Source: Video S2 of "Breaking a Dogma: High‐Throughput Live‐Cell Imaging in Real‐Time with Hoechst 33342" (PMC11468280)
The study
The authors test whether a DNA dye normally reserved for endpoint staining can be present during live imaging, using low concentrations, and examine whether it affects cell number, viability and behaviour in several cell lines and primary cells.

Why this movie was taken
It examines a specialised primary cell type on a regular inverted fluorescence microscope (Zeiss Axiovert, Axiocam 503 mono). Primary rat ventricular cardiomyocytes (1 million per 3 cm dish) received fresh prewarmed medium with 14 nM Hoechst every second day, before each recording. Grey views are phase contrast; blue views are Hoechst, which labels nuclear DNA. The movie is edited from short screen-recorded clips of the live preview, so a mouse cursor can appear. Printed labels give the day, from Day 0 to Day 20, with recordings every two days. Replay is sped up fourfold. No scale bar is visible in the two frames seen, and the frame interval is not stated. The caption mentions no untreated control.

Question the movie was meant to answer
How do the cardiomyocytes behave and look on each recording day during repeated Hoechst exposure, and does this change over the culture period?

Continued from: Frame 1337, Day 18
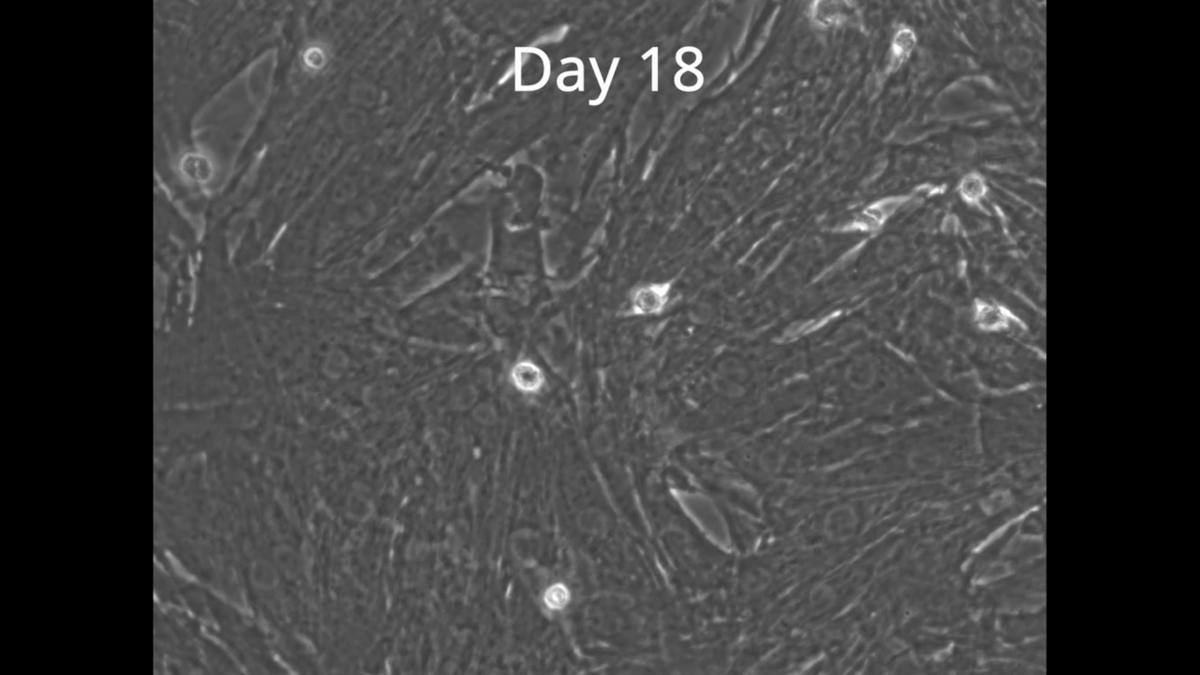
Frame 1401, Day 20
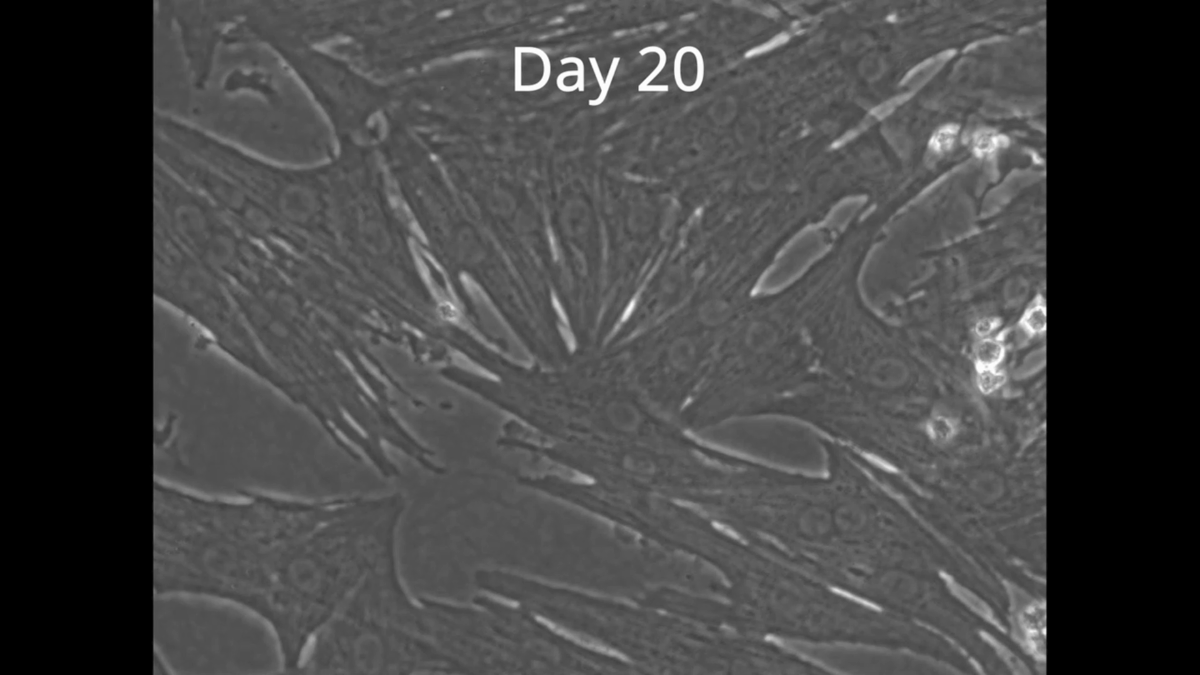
The Day 18 sheet is largely living and still beating. Hoechst confirms that several of the faint round outlines in phase are intact, smooth nuclei. Many are tugged and released together about every 7 frames, matching the phase rhythm, and none condenses or divides during the clip. One round cell coincides with a single small, intense DNA body, as in pyknosis. Most other rounded or pointed cells have no matching condensed nucleus, so they may be remnants or lie out of focus, and the partly retracted living-cell reading is less secure for them. A few compact or bent, intense bodies lie on or beside intact nuclei, perhaps dying cells on or inside neighbours.

By Day 20, in what is probably another field, cells form tense, converging bundles and narrow bridges between broad, smooth areas with sharp, curved edges. Pull may have exceeded adhesion so that the sheet retracted, but very flat cells could also fill these areas; missing nuclei there would favour retraction. Nuclei with nucleoli remain visible in the sheet. The field change cannot establish decline or dye toxicity.

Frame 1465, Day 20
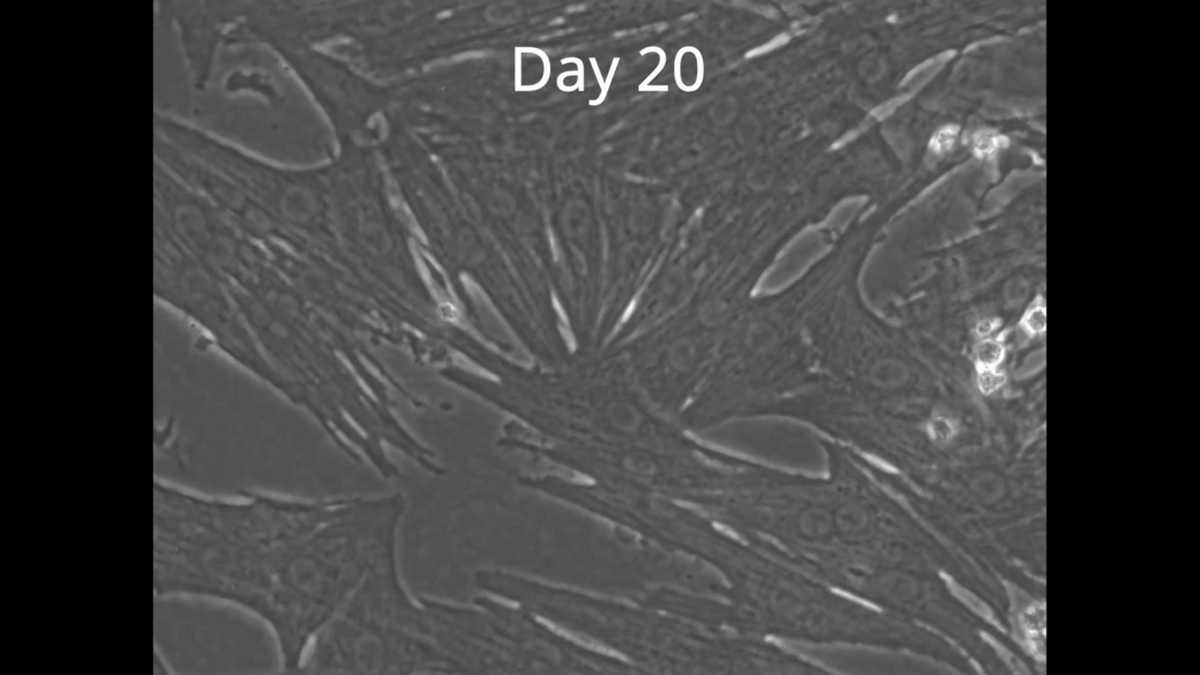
The Day 20 sheet beats fast and regularly. The fan of bundles and other parts of the sheet shift and recoil together about every 6 frames through most of the clip. The regular alternation fades near the end, which could be a pause or a change of rate. Strands of the fan move along their length by a few per cent of a nuclear width, so the lines that seem to carry resting tension also carry active contraction.

The interior of the large smooth area does not move, although its cellular margin is tugged slightly with each beat. The smooth areas neither widen nor close overall, so any retraction happened earlier or is slower than this clip. Several are lens-shaped with their long axis along the neighbouring bundles, as expected if aligned cells parted sideways under pull, and repeated beating may have added to that pull.

Round nuclei with nucleoli show in the surrounding sheet, but I see none inside the smooth areas, which leans toward gaps; very flat cells can still hide in phase contrast, as the Day 10 and Day 14 nuclei suggested, so Hoechst must decide.

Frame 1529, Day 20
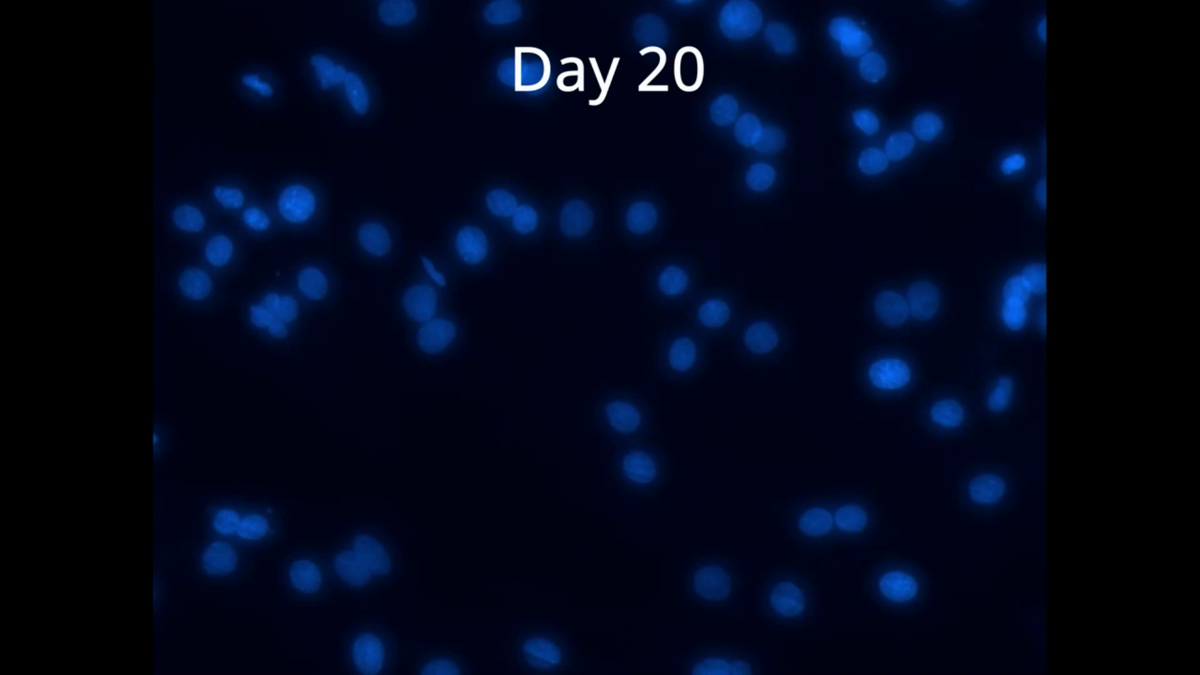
The Day 20 sheet is still mostly living and beating, and its smooth areas are probably real gaps. Groups of nuclei are tugged and released about every 6 frames, close to the phase rhythm, although the two sides of the field are less in step than before. Hoechst shows intact, mostly oval nuclei in the surrounding cells, some matching the nuclei seen in phase, but almost none inside the large or lens-shaped smooth areas. This favours the sheet having parted under tension, although thin cell extensions could still cover the dish. One small, ragged nucleus matches the isolated dark patch inside a gap, perhaps a stranded or dying cell.

The point where the bundles converge holds no nuclei, again favouring cytoskeletal alignment over crowding. A sliver-like nucleus lies along a narrow strand, as if squeezed within a taut cell. Lobed DNA groups may be misshapen or overlapping nuclei, whereas most phase-bright clumps lack matching compact DNA and are probably debris.

No nucleus condenses or divides. Contraction thus persists to the last recording day in dye-loaded cells; without a control the gaps cannot be blamed on Hoechst rather than long culture.

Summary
Ventricular myocytes couple calcium release to sarcomere shortening, and share a culture with probable non-myocytes; adhesions, cell contacts and cytoskeletal tension hold the layer together. On Days 0–2, attached cells formed a loose network of ridged, elongated cells and flat cells, probably beating weakly on Day 0 and clearly and slowly on Day 2. Hoechst showed mostly smooth, oval nuclei, while compact or broken DNA in several rounded cells fitted apoptosis, probably partly from isolation stress. The Day 4 field showed no beat. By Day 6 the cells formed a nearly continuous, aligned layer, with weak, irregular beats through Day 8. From Day 10 to Day 20, bundles that often fanned from shared points beat rhythmically, and their nuclei were tugged at nearly the same rhythm. Dead, rounded cells rocked where the cells beneath them contracted. Pyknotic cells appeared through at least Day 18, but most nuclei stayed intact. At Day 20 the sheet contained smooth areas almost without nuclei, probably gaps where it parted under tension. No completed division or new death was visible. The recording days probably show different fields, so these are population snapshots, not cell histories.

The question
Yes, the movie shows that contraction and mostly intact nuclei persist to Day 20 despite repeated Hoechst. The movement is small, at most several per cent of a nuclear width, but it is shared between distant patches, differs in direction from place to place, and recurs in both phase and Hoechst views, best on Days 2, 10, 12, 16, 18 and 20. It is absent in the Day 4 field. Appearance changes from a loose network (Day 0) to an aligned layer (Day 6), fanned bundles (Days 10–18) and probable gaps (Day 20). With changing fields, no myocyte marker and no untreated control, the movie shows that beating is compatible with the dye, not that the dye has no effect.

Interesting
1. The beat interval shortens, from about 25 frames on Day 2 to 11–12 on Day 10, 7–10 on Days 14–18 and about 6 on Day 20. If playback speed is the same throughout, the rate rises about fourfold. Maturing coupling, a change of pacemaker or dish temperature could each explain it. I am confident of the trend between these fields, less of its cause; the Day 20 rate lies at the limit of the time sampling used. Calcium imaging of one marked field at fixed temperature, with and without dye, would test it.

2. On Day 12 two groups of cells beat at about a 1:2 ratio, in phase and again under Hoechst. This could be conduction block through non-myocytes or separate pacemakers; confidence in the two rhythms is good, in the cause low. Voltage mapping with connexin-43, troponin and vimentin staining would separate these.

3. Bundles converge on points without clustered nuclei (Days 12 and 20), and the Day 20 fan itself contracts. These points could be shared adhesion or tension centres, perhaps preceding the gaps. Staining actin, vinculin and α-actinin, traction-force imaging and mild myosin inhibition, with one field followed throughout, would test it.

4. Nuclei often lie in close pairs, some are large, and a few groups look lobed (Days 12–20). Myocyte binucleation, polyploidy, faulty division or overlap could explain them. Membrane and troponin staining, DNA-content measurement and EdU in dye-free and treated cultures would help.

